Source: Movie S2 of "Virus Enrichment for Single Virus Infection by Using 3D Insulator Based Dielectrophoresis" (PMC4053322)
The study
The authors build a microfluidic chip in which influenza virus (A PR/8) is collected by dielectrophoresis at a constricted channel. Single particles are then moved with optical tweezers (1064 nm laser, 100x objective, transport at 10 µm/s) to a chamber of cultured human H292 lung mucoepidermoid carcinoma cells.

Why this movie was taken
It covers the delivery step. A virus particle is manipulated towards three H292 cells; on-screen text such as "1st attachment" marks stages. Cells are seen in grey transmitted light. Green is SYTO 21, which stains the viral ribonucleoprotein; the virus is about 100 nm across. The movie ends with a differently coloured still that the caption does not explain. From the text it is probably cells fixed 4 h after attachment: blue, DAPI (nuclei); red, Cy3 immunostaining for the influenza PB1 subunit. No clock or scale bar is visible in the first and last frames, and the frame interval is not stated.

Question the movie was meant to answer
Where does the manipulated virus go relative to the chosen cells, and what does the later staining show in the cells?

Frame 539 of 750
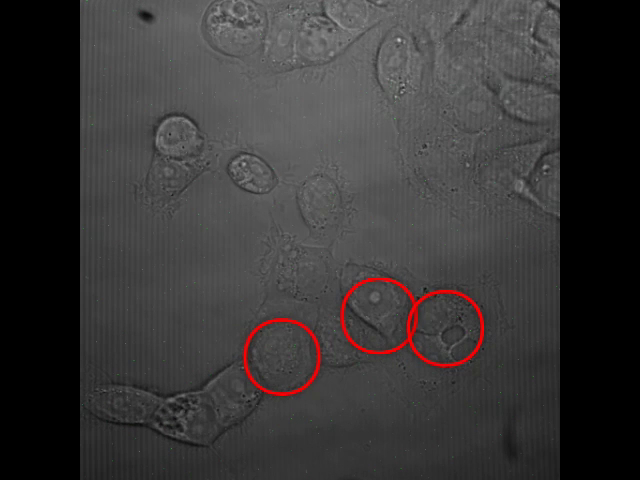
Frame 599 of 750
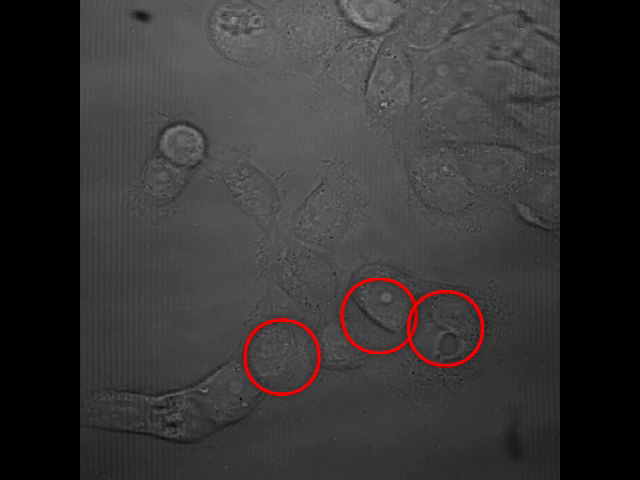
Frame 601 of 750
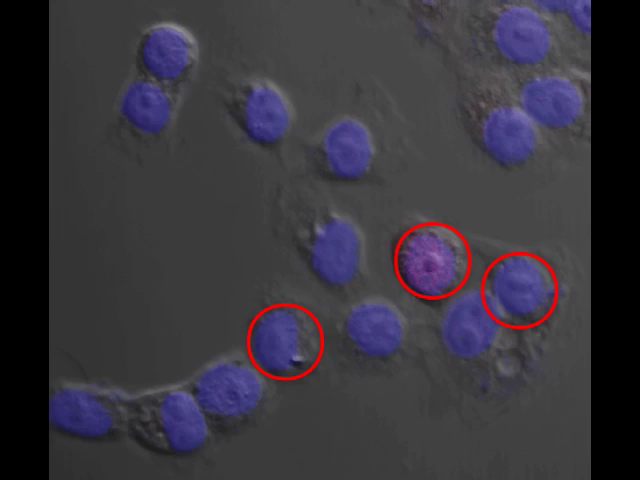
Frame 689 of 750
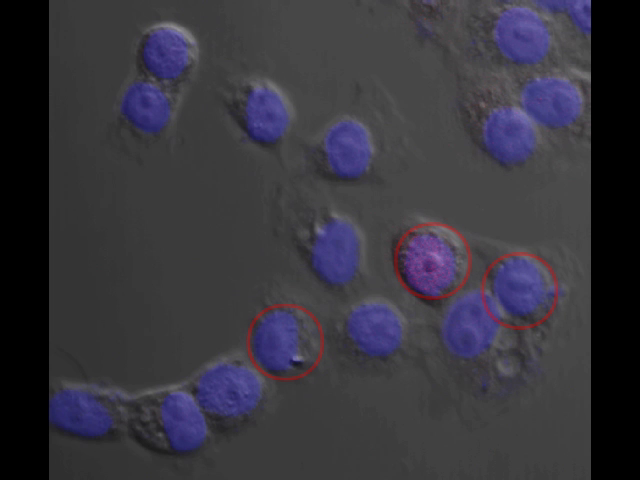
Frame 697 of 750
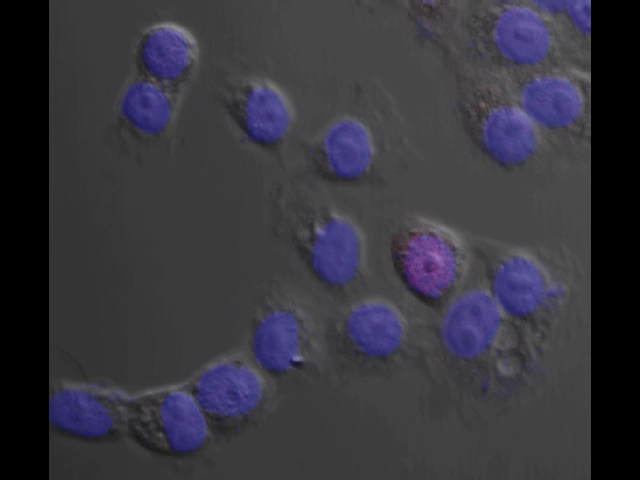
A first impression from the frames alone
Infection outcome does not follow the best-tracked delivery: only the middle target makes nuclear PB1. Seen: one nucleus, the nucleolus-bearing middle target, carries strong granular PB1 signal. The tapered cell, whose virus was tracked most clearly (301-449), and the last target do not. The second particle was last seen moving away from the positive cell (about 261-285). Established: many influenza virions carry or express incomplete genomes, so one delivered particle need not give PB1. Inference: delivery and productive infection are separable here. Differences in particle completeness, release from the trap, or the state of the receiving cell could decide the outcome, or the positive cell may have been reached at an unseen moment.

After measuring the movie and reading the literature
One of three virus-targeted cells became infected
Three lung cells were each offered a laser-carried influenza particle and only one of the three later stained for viral protein, an uneven result that the paper itself reports and that this one movie cannot explain.

What cannot be tested comes first. There are three cells, one field, one still, one viral protein, no mock-trapped cell, no cell-cycle marker and no tracking to fixation. The cause of the uneven outcome is therefore open.

Influenza particles were carried by optical tweezers to three lung cells, later stained for PB1, a viral polymerase subunit. One of three is positive. Target 2 has a red excess of 31.6 against 5.3 +/- 1.1 in 13 other nuclear objects, unsaturated; targets 1 and 3 match bystanders. Fig. 7 shows the same.

The reader contrasted this with the best-tracked delivery. The tracking is confirmed but its meaning changes. The third particle sits at one image point, about x347,y207, in 72 of 73 frames, almost the point where the first particle sat. I infer that this is the trap. So target 3's particle was never shown released, and its negative result says little about delivered virus.

Target 1 is the better case, but it is one cell. In frames 231-259, after the stage had moved, a spot lies on that cell in 9 of 15 frames, where control boxes rarely exceed 4. Its paired vesicles identify the cell (match 0.85 against 0.55), though its body alone does not (0.45 against 0.38). The spot is 22 px, about 3 um, from where rigid travel would put it. Against retention, it is seen in only 2 of 20 frames of 261-299 and 1 of 20 of 411-449. Focus, bleaching, entry and loss cannot be separated, and a cell vesicle is not excluded.

The reader was right that the second particle left the positive cell. It moved about 30 px to the presumed trap point between 263 and 283 while cells stayed still. Recapture is inference. It is lost after about 285, and its approach is poorly recorded too, 6 of 37 frames. Later binding, a second particle on the rim, or free virus remain possible.

A caution: the vacuole that marks live target 1 lies beside an uncircled nucleus in the fixed image. Both nuclei are negative, so the 1 of 3 count stands.

The paper already says that infection of the three cells was not uniform and suggests cell cycle. The same system earlier showed G1-preferring binding and recapture of unbound virus, and single virions often fail to express a segment.

Verdict: observation confirmed; separability partly supported, resting on target 1 alone; result in the source paper. What is left as new is one possible bound-but-negative cell. Movie S1 cannot test it.

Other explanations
Probabilities overlap because causes may combine. 
1. Delivery difference (about 45% that it contributes for target 3; 20% that it explains both negatives). For: at the trap point in 72 of 73 frames; target-1 spot later not seen. Against: target-1 spot in 9 of 15 frames away from the trap. 
2. Cell-cycle state/sialic acid, the authors' view (about 25%). For: earlier binding data. Against: no cycle marker here; the earlier effect is on binding. 
3. Target 2 infected by an untracked or free particle (about 15%). For: its tracked particle leaves the rim. Against: no other segmented nucleus in the field is positive, 0 of 13 objects. Two particles on the rim, one staying, is also possible. 
4. Stain artefact or sticky cell (about 5%). For: target 2 is rounder and more granular in Fig. 7. Against: nuclear and about 7-fold over targets 1 and 3. 
5. Wrong cell circled as target 1 in the fixed image (about 30%). For: the vacuole lies beside the uncircled nucleus. It does not change the outcome: both are negative (5.3 and 8.0). 
6. Target-1 spot is autofluorescence or another particle (about 25%). For: 22 px off the predicted place, no pre-delivery image. Against: such a spot appears at only one other cell site in that segment, target 2; it is also there on approach in the same focal plane, 3 of 5 sampled frames 167-183 above a threshold of 15 with one more at 14.8, and is absent when focus is changed (191-231).

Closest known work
Nearest: PMC4053322 (source, opened): the same 1 of 3 result and the same reading that delivery need not give infection, with a cell-cycle explanation. 
PMC3715512 (Ueda 2013, passages opened): same system and H292 cells; virus released on S/G2/M cells did not bind and was recaptured, then bound G1 cells and could not be recaptured; PB1/PB2 mRNA in bound (n = 5) but not unbound cells. Differs: there binding decides the outcome; here a possibly bound particle is followed by no PB1. 
PMC6684657 (passages opened): H3N2 Pan/99, each segment has a 58% chance of being replicated after single-virion infection; no tweezers, other strain. 
PMC6212824 (passages opened): PR8 used; semi-infectious particles that fail to express one or more genes are the bulk of influenza A populations. 
PMC4673863, PMC6600203, PMC10395763 (openings only): cell-to-cell variation and defective virions. PMC3592173 could not be opened. 
Left as new: only a possible bound-but-PB1-negative single case (target 1), unproven.

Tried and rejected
Rejected as explanations: red saturation or background offset; stage drift for the second particle, at most 0.3 px against about 30 px; random speckle for the two spots, 9 of 15 against 95th percentile 4. 
Against my reading or failed: whole-cluster match between segments 0.23; target-1 body-only match ambiguous, 0.45 against 0.38; the target-1 and target-2 spots are not found in 411-449, at most 1 of 20 frames each, although the third particle is seen there; the change in focus, bleaching, entry or loss cannot be told apart. The second particle is seen at the trap point in only 6 of 37 frames on approach, 161-181, so its delivery is poorly recorded. A small step at frame 263 (0.98 against about 0.7) means that an edit in the second segment is not excluded.

